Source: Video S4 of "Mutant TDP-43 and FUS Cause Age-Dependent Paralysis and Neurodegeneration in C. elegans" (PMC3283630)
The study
The authors made transgenic C. elegans that express full-length, untagged human TDP-43 or FUS, wild type or carrying an ALS-linked mutation, in the worm's 26 GABAergic motor neurons (unc-47 promoter). They test what these proteins do to movement, lifespan and neurons.

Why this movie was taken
It is part of a motility assay in liquid culture. Age-synchronized young adults were placed in 96-well plates (20 µl and 20–30 worms per well, 20°C, on a shaker) and their movement was scored every 2 hours. This movie shows worms expressing mutant FUS (S57Δ) after 6 hours in liquid; companion movies show time 0 and the other strains. The view is a single well under a stereomicroscope, in greyscale transmitted light, with no fluorescent marker. There are 299 frames. The methods give a rate of 300 frames per second, but no clock is printed, so the real time span is unsure. No scale is given. The file order and caption agree on the identity; no label in the frames confirms it.

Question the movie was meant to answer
How do worms expressing mutant FUS move after 6 hours in liquid?

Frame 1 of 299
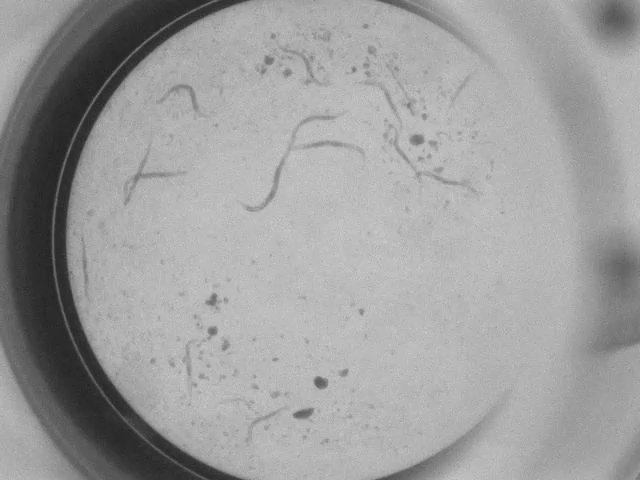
Each worm here is a neuromuscular system with its inhibitory half under test. In *C. elegans*, cholinergic motor neurons contract body-wall muscle on one side while GABAergic D-type neurons (19 of the 26 GABA cells) relax the opposite side. In liquid, healthy adults thrash with alternating dorsal and ventral C-shaped bends, roughly two cycles per second in other work. That fast alternation leans on timely relaxation of the opposing muscle: worms lacking GABA transmission swim at lower frequency (PMC7986531). Hours of swimming also impose a sustained load. These animals make human FUS S57Δ only in the GABAergic neurons, so if they fail, the fault should begin there and reach the muscle through lost or mistimed inhibition. The untagged protein is invisible, and posture and movement are the only readout.

After 6 hours in liquid, about fifteen worms are discernible, scattered or overlapping among clumps of probable food or debris. One is arched in a C. The long central S is nearly twice the length of any neighbour, so it is probably two worms touching end to end. Several, including the one beside the well wall, lie nearly straight. Their bodies remain extended rather than tightly shrunken, but an arched worm could be mid-stroke or stalled, and a straight one paused or paralysed. Only whether these postures alternate can separate those states.

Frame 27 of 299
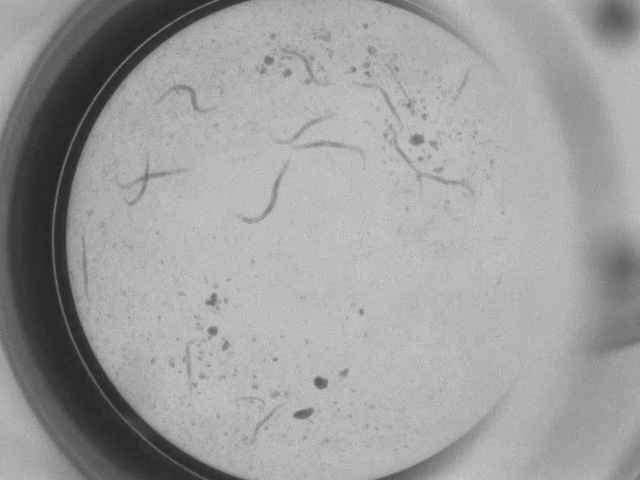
At 6 hours, the motor circuit still produces alternating bends in some animals while others barely move, so the decline is uneven across the well. The two central worms separate here. The lower one uncurls its free end, bends it the opposite way by about frames 14–18, then hooks back by frames 26–27; its upper neighbour also reverses curvature. Each reversal means one muscle side shortened as the other lengthened, so these animals retain usable, though not necessarily normal, coordination.

One cycle takes roughly 24 frames in the lower animal. At 300 frames per second that would exceed 10 Hz, implausibly fast for this worm. Non-transgenic worms filmed in the companion movies cycle in about 15–17 frames; if they thrash near 2 Hz, the true rate is close to 30 per second and this swimmer runs at about 1.2 Hz, slower than they do.

The crossed pair begins nearly straight, then from about frame 19 the horizontal worm lifts its outer end while its partner curls its lower end, so both can contract, only slowly. The arched worm mainly shifts its end, and the horizontal worm beside the swimmers and the wall-side worm hardly change. Lost GABA signalling, fatigue or a quiescent bout could each explain that stillness.

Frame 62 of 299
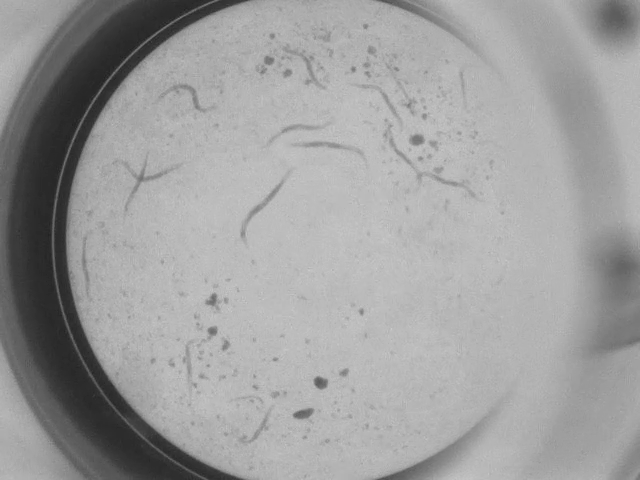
The motor circuits in this well are in different states. The two central swimmers keep a regular rhythm, while other animals bend slowly or hold one posture. The lower swimmer goes from a hook through the opposite bend and back to the hook in about 25 frames, then starts again, while its upper neighbour alternates between arch and U in about 20. This supports the earlier cycle estimate and shows repeated dorsal–ventral switching.

The crossed pair on the left forms an intermediate class. The horizontal worm holds a U at its outer end, then slowly lets it open toward an S, while its partner releases its lower hook by about frame 50. Their muscles can still shorten and lengthen, so they are slow, not fully paralysed.

The arched worm keeps its bend for about one and a half of its neighbours' cycles, so it is not simply mid-stroke. Failed relaxation of the shortened side would fit, but so would quiescence. The wall-side worm begins to flex at the end of the interval, which argues against complete paralysis. Since all share one well, the differences probably lie in each animal, perhaps in how far GABAergic function has declined.

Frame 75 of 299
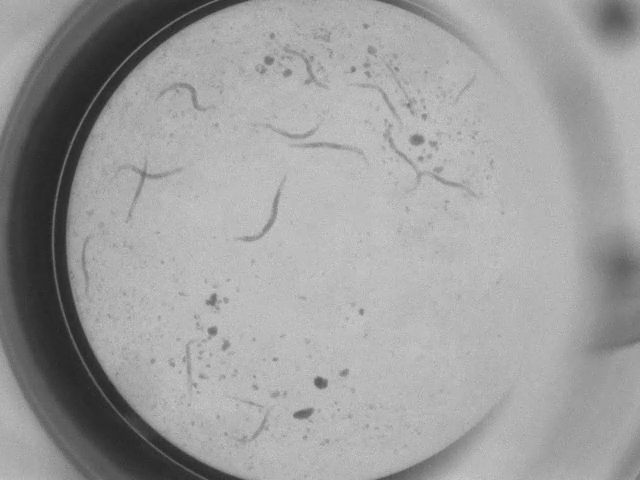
The two central swimmers still pass each bend along the body, so their motor circuit coordinates neighbouring segments as well as switching sides. In the lower animal, the bend near its lower end moves toward the other end and fades as that lower end straightens, then hooks the opposite way. This takes about 11–13 frames, the half-cycle expected from the earlier estimate. Its upper neighbour reverses one end first, then the curvature moves inward, turning an arch into a U. In forward swimming, waves run from head to tail, so the leading ends are probably heads.

Slower animals also act now. The wall-side worm curls one end from nearly straight into a C between about frames 61 and 73, and the horizontal crossed worm folds its outer end down from S toward an arch. A worm near the opposite wall swings to a new orientation. The arched worm holds its bend for another half-cycle, and its horizontal neighbour hardly changes. In other work, worms lacking GABA transmission still undulate but lose fast rhythms, most of all when swimming (PMC7986531). These waves therefore do not prove intact inhibition, and stillness alone does not show its loss.

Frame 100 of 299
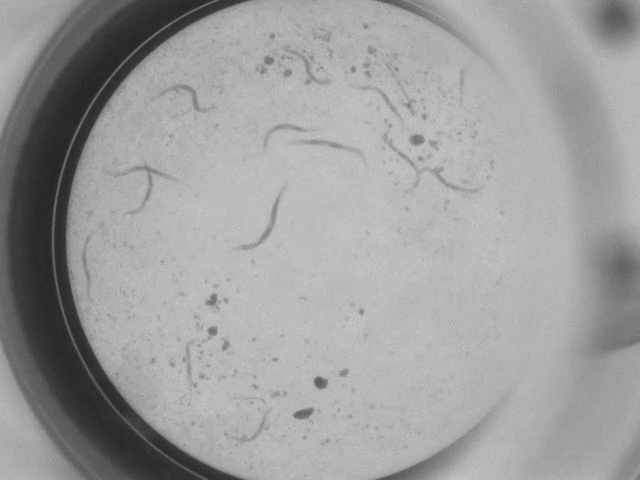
The motor circuits in this well now separate by rhythm as well as by whether they move. The lower central swimmer uncurls, straightens and returns to its hook in about 24 frames, while its upper neighbour repeats its U and arch in about 18–21. The lower animal's return bend is also shallow this time, giving a lopsided stroke. Incomplete relaxation of one muscle side could produce that, but so could a turning bias or a body rolled so that part of the bend lies out of the focal plane.

Both crossed worms change bend during this same interval. One curls its lower end from nearly straight, and the other completes its slow shift from an S to an arch. Their muscles can still redistribute contraction, but at a fraction of the swimmers' rate. A worm by the clumps slowly deepens a bend. A small, faint worm among the lower debris reverses its tip and hooks it back by about frame 97, some 35 frames after its last such hook, so it too alternates slowly. The arched worm extends one end slightly while its mid-body stays fixed, so residual drive probably reaches its end without switching the main bend. Weak inhibition, fatigue or quiescence all remain possible.

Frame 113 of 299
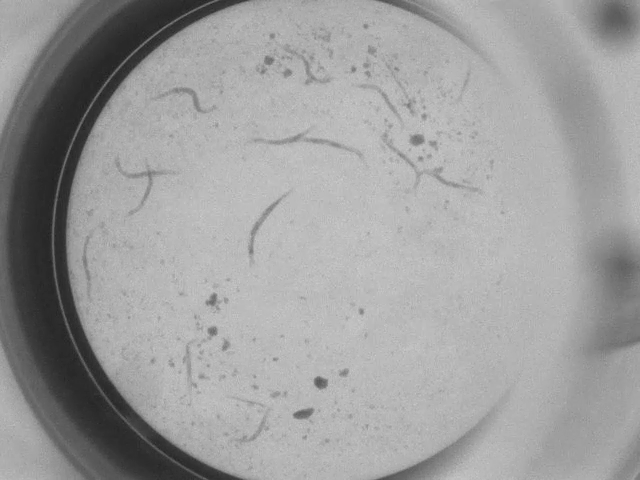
The swimmers' motor circuits complete another switch of muscle side, again starting at one end. The lower central animal loses its hook by about frame 107, bends its lower tip the opposite way, then spreads that bend into a mid-body C by frame 113 while the tip is already straightening. This bend is fuller than its last return stroke, so the lopsidedness varies from cycle to cycle and argues against a fixed failure to relax one side. Its upper neighbour flips its leading end upward within about 7–9 frames and is already lowering it again.

The horizontal member of the crossed pair, after holding its arch for about 15 frames, reverses its outer end between frames 100 and 107 and has a U by about 112, a burst at nearly swimmer speed. Its muscles can switch quickly, so its deficit may lie in sustaining or spreading the rhythm along the body. Its partner slowly opens its lower hook. The arched worm and the horizontal worm beside the swimmers barely change, which still cannot distinguish weak inhibition from fatigue or quiescence.

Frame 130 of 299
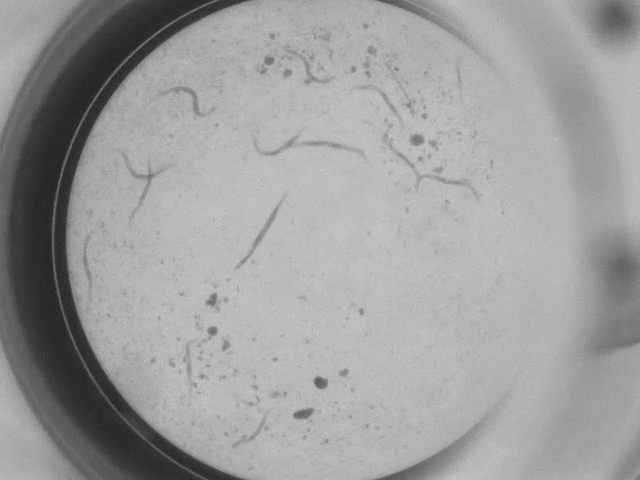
The two swimmers' motor circuits still pass bends along the body, but the lower animal's strokes are weakening. It carries its C-bend out through a nearly straight posture, hooks its lower end back by about frames 119–121, then unrolls and is almost straight at frames 127–130. This hook comes about 23 frames after the last, so the rhythm has not slowed, but it is the shallowest so far in a run of declining hooks. The straight posture could be the midpoint of the next reversal or the start of a pause.

In its upper neighbour, an arch forms near the leading end, moves along the body, and is followed by an opposite bend that makes a U by frame 130. That order supports intact head-to-tail coordination, assuming the leading end is the head.

The horizontal crossed worm holds its U for most of this interval while its partner straightens. The faint worm in the lower debris bends one end into a tight hook instead of reversing as before, and one clump worm bends its tip. These muscles still respond, but without sustained fast alternation; weakened GABA output is plausible but unproven. The arched worm keeps its bend.

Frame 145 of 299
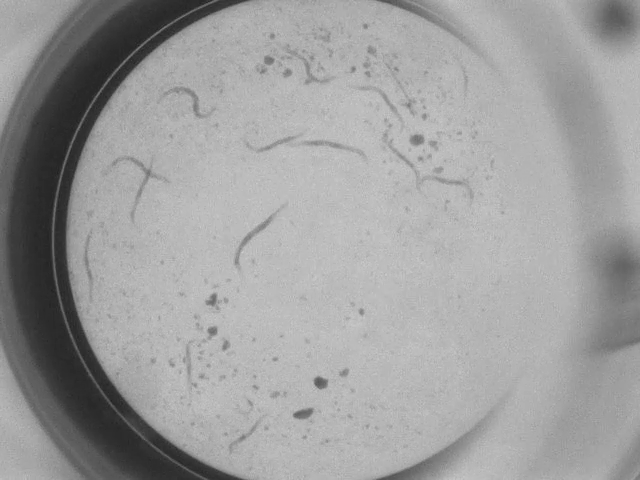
One of the slow animals now drives a complete bend reversal along its body, so its motor circuit can still switch muscle sides and pass the switch on. The horizontal member of the crossed pair begins as a U, lowers one end first, then drops the opposite end by about frames 143–145, leaving an arch. This weakens the idea that it mainly fails to spread bends; sustaining speed and rhythm looks the likelier deficit.

The lower central swimmer misses a reversal. After straightening, its tip hooks at frames 133–135 toward the same side as before, with no opposite bend between; the tip looks dark and shortened, so it probably also tilts out of the focal plane. The hook never travels up the body. It unrolls by 140, and only then does the tip bend the other way, with that bend reaching toward mid-body by 145. Since the earlier hook had already released, the fault lies in starting the opposite contraction rather than in slow relaxation; a brief search-like head movement is equally possible. Its upper neighbour goes from U to arch and starts a new U in about 15 frames.

The arched worm and its horizontal neighbour hardly change, and the faint debris worm curls further. Uneven inhibitory output fits, but so do fatigue and quiescence.

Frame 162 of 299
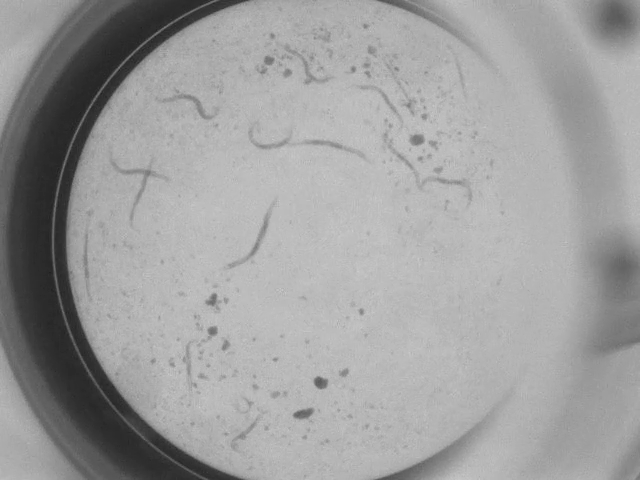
The slow animals' motor circuits can still alternate. The horizontal member of the crossed pair goes from arch to U over this interval, lifting its outer end first while the rest follows. With its earlier U-to-arch switch, that makes nearly a full cycle in about 32 frames, slower than the swimmers but rhythmic. The arched worm's main bend opens and flattens gradually, and its far end levels out: its shortened muscle can lengthen, which argues against permanent contracture. The wall-side worm likewise straightens from the C it has held since about frame 73.

The two swimmers now diverge. The lower animal carries its C-bend through an S at about frames 153–156 into the opposite bend by 162, a normal half-cycle for it, so its missed reversal has not recurred. Its upper neighbour spreads its U to the trailing end, but instead of reversing it holds the U from about frame 151 and curls its leading tip further in by 162. That missed switch could reflect late inhibition of the contracted side, a deliberate turn or a brief pause. The neighbouring horizontal worm barely moves.

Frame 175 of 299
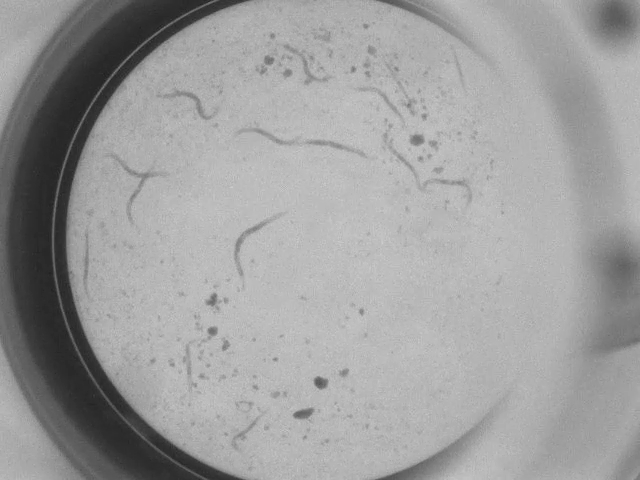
The upper swimmer's circuit releases its stalled bend, and the release is fast. It holds the U until about frame 169, so the hold that began near frame 151 lasted about 18 frames, roughly one of its usual cycles. Its leading end then swings out and the body becomes a shallow S by frames 173–175. The contracted side can therefore still lengthen within a few frames, which weakens late or failed inhibition as the explanation for the hold; a pause or turn, or an intermittent fault in starting the switch, fits better.

The lower swimmer keeps time. It straightens at frame 164, hooks its lower tip the opposite way by 166–169, then passes that bend toward mid-body while the tip straightens by 175, again about 13 frames.

The crossed pair stays slower: the horizontal worm's outer end begins opening from its U, and its partner gradually curls its lower end. The faint worm in the lower debris has curled into a closed ring and stays in it, so its earlier slow alternation has stopped. One muscle side must be contracted along most of its body. The arched worm and horizontal neighbour barely change, so their stillness remains unexplained.

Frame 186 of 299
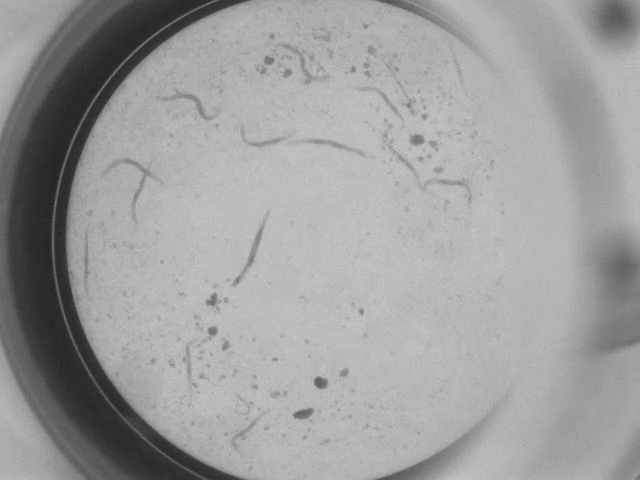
The upper swimmer's motor circuit has restarted its rhythm after the long hold. Its arch moves toward the trailing end and flattens, while its leading tip drops by frame 179, then flips upward by 182 and starts a new U by 186. That is about 15 frames after the U was released, matching its quicker earlier cycles. The hold was therefore a temporary interruption and left no obvious slowing, which fits a pause or turn better than a lasting loss of inhibition.

The horizontal crossed worm reverses from U to arch, outer end first and the opposite end following. Most of this switch takes about 10 frames, close to swimmer speed, yet its arches recur only after about 41. It seems to lose time by holding bends rather than by moving slowly between them, so initiating each switch may be the weak step.

The lower swimmer's C-bend moves away from its lower end and fades. That tip turns back only slightly before the body straightens by 184–186, another shallow stroke. The arched worm and horizontal neighbour barely change.

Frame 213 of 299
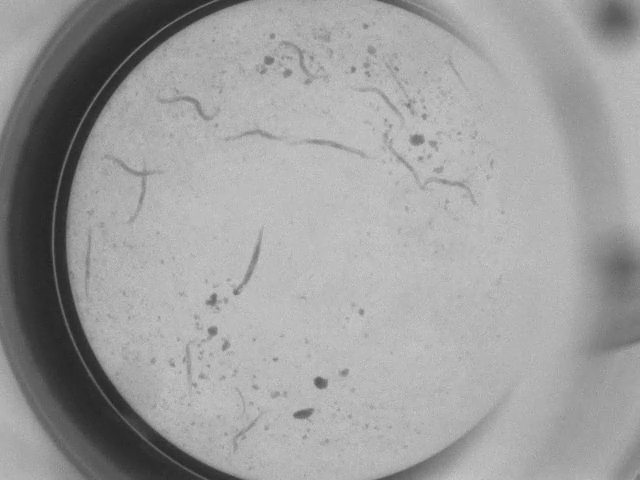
The horizontal crossed worm's motor circuit switches sides and then begins the next switch with little delay. Its arch flattens by frame 191, its outer end lifts by 199 and the U is complete at 204. That same end is already folding outward by 209–213. Its previous U lasted about 13 frames, so long holds alone do not set its pace: hold time varies, and slow progression also contributes. Its partner reverses a shallow bend only gradually, over the whole interval, so its muscles too can still alternate.

The faint worm in the lower debris opens its ring at about frames 197–207 and straightens within some 10 frames. Its coil was therefore neither permanent contracture nor paralysis; a held bend released by the circuit, or an ordinary resting posture, would fit.

The upper swimmer repeats its U after about 17 frames and its arch after 15–17, with no new hold and slightly faster than before its pause. The lower one recovers from its shallow stroke: its tip hooks at 195, a full C forms by 199, then it straightens and bends its tip the opposite way by 213. Neither shows progressive fatigue at this scale.

The arched worm and horizontal neighbour stay nearly still. Intermittent rhythm could reflect weakened GABA output, but that remains a guess.

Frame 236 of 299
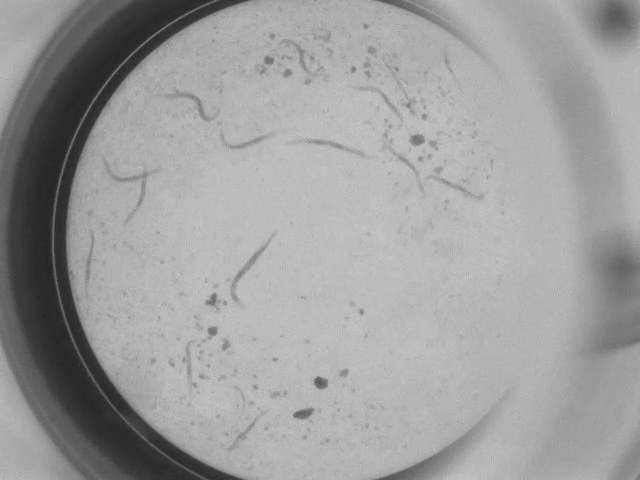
The lower swimmer's motor circuit misses a beat again, while its upper neighbour keeps time. The lower animal carries its bend to mid-body by frame 217, straightens by 221, and stays nearly straight at full body length until about 232, before its lower end hooks back by 236. About 40 frames separate its previous C, near 197, from this one, against about 24 in its regular cycles and 37 when it missed a reversal at about frames 124–140. Since the old bend had already released, slow relaxation is a poor explanation; the delay lies in starting the next contraction, through a brief pause or an intermittent rhythm fault. Two long cycles do not establish fatigue, but they show a recurring irregularity.

The upper swimmer repeats its U after about 17 frames. The faint worm in the lower debris, just uncoiled, now alternates too: it forms a C near 216, reverses by 223–227 and returns to the C by 235, about 19 frames, close to swimmer pace. A worm can thus leave a long held posture and swim.

The horizontal crossed worm goes from arch to U, outer end first, about 31 frames after its last U. Its partner curls its lower end, then opens it by 236. Near the clumps, one worm gradually straightens its arch. The arched worm changes mainly at its ends, and the horizontal neighbour barely moves.

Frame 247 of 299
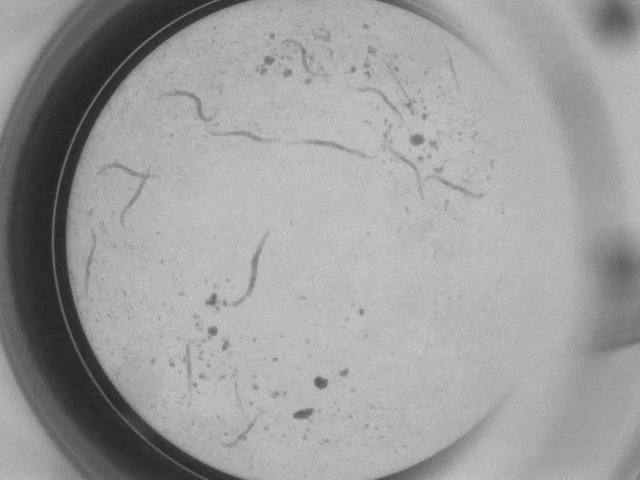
The lower swimmer's motor circuit recovers from its missed beat with a well-propagated stroke. The new hook deepens and moves up the body by frames 240-241, the lower tip straightens at 243, and by 247 it hooks the opposite way while the older bend persists further along, making an S. This tip reversal takes about 11 frames, close to its usual half-cycle, so the long pause was a temporary failure to start a contraction and left no slowing in the next stroke.

Its upper neighbour also passes its U backward, and its leading end reverses within about 7-9 frames. The horizontal crossed worm does the same at nearly that speed, its outer end folding from U to arch while the inner part follows, so its circuit can again switch sides quickly even though its overall rhythm is slower. Its partner reverses its lower-end bend more gently.

The arched worm shifts only at its end and the horizontal neighbour stays nearly still, so uneven inhibitory function remains plausible, with fatigue or quiescence not excluded.

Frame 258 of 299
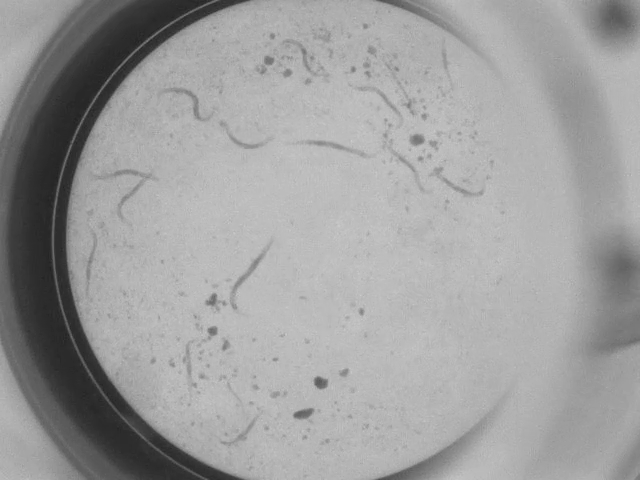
Both swimmers' motor circuits complete another on-time switch of muscle side, so the lower animal's missed beat has not returned. In that animal the bend leaves the lower end and fades as the body straightens by frames 253–254. The same tip then hooks the opposite way by 256–258, about 11 frames after its last reversal. Its upper neighbour lifts its leading end sharply by 251–253, and the resulting U moves toward mid-body while the tip unbends by 258. The front is therefore already releasing while muscle further back is still contracting.

The horizontal crossed worm is slower: its outer end rises from arch to nearly level as the arch flattens, the start of its usual switch. Its partner gradually deepens its lower-end hook. Near the clumps, a nearly straight worm bends up its far end, so it too has working muscle drive but no sustained rhythm in view.

The arched worm keeps its main bend and the horizontal neighbour barely moves. Uneven loss of inhibition remains possible, as do fatigue and quiescence.

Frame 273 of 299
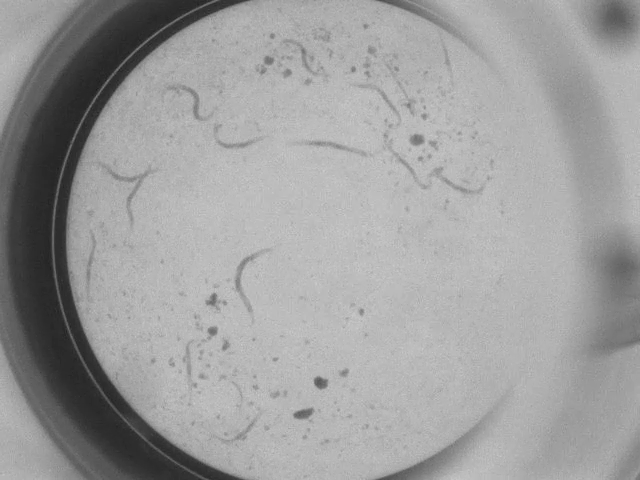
The horizontal crossed worm's motor circuit makes one of its fastest switches. Its outer end lifts from 258, the U is complete by about 265, and that end is folding outward again by 273. This reversal took only about 7 frames, at swimmer speed, yet its U's still recur only about every 30 frames. Muscle contraction and relaxation can therefore be quick while the rhythm driving them is slow. Its partner opens its lower-end hook and straightens gradually.

The lower swimmer makes its deepest C of the movie so far, but it lingers: the front stays strongly bent from about 260 to 270, and the bend reaches mid-body only as the lower end straightens by 273. Its C's are now about 28 frames apart, slower than its regular 24. Its upper neighbour sends an arch inward from its leading end while that end flips up again, returning to a U about 20 frames after the last.

Among the lower debris, the faint worm keeps alternating, reversing by 259–263 and forming its C again by 273, about 19 frames per cycle. The arched worm's far end curls down, so the bend that had flattened is re-forming; the horizontal neighbour stays still. Intermittent drive fits weakened GABA output, but quiescence or fatigue would look similar.

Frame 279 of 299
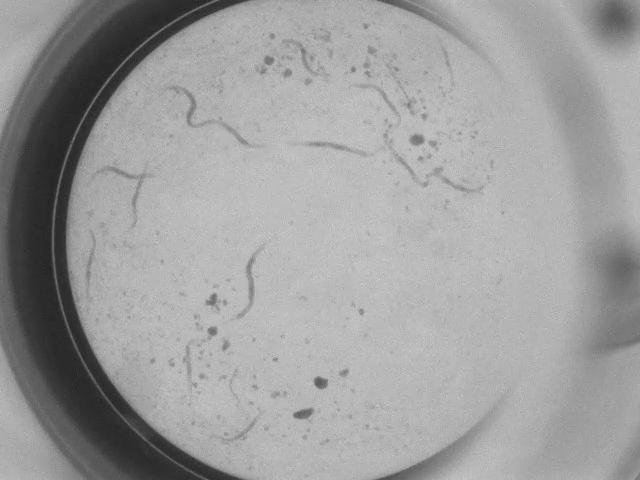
The arched worm makes its quickest change yet as the upper swimmer's leading end reaches it. The swimmer's tip meets or overlaps the arched worm's lower end at about frames 276–277, and within about 4 frames the arched worm's lower body shifts and its shape tightens from an open hook into a deep S. A touch-evoked contraction would do this, but so would a passive push by the swimmer, and the frames cannot separate them.

Both swimmers reverse their bends at the leading end while the previous bend is still travelling backward, so neighbouring segments remain coordinated. The upper swimmer unfolds its raised end within about 3 frames and arches it by 279, as the old U moves toward its tail and flattens. The lower swimmer changes from C to S: its lower tip straightens around 275 and then bends the opposite way, with the older bend persisting further along. This hook comes about 31 frames after its last on the same side, against 24 in its regular cycles, because the preceding C was held.

The horizontal crossed worm keeps folding its outer end from U toward arch, while its partner barely changes. The faint worm in the lower debris passes from C into a shallow S in step with its usual rhythm. The horizontal neighbour stays still.

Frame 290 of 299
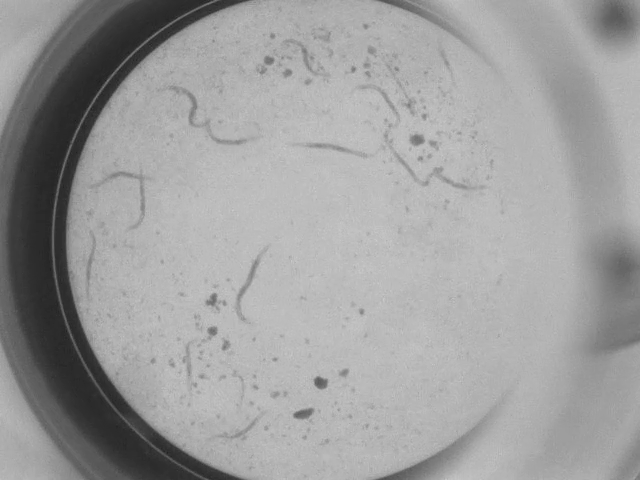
The swimmers' motor circuits each complete another quick switch of muscle side, and in both the new bend follows the old one backward. The upper swimmer's arch travels toward its tail while its leading end lifts at about frames 284–286. By 290 it is a U again, about 16 frames after the last. The lower swimmer's tip straightens by 283, then hooks the opposite way by 288–290 as the older bend moves up and fades. That reversal took about 11 frames, so it can still switch promptly, although the full cycle since its last C remains long, near 29 frames.

The crossed pair now bends together: the horizontal worm drops its outer end and completes its arch by about 285, while its partner deepens a lower hook. The faint worm in the lower debris reverses and is nearing its next C, on its usual 19-frame rhythm.

The arched worm holds the tight S it took up when the swimmer's tip arrived, and it does not go on to alternate, although the tip still meets or overlaps it. A single shape change followed by stillness would fit a brief response without a sustained rhythm, or a body merely pushed aside. The horizontal neighbour stays still. Fatigue, quiescence and faulty inhibition all remain open.

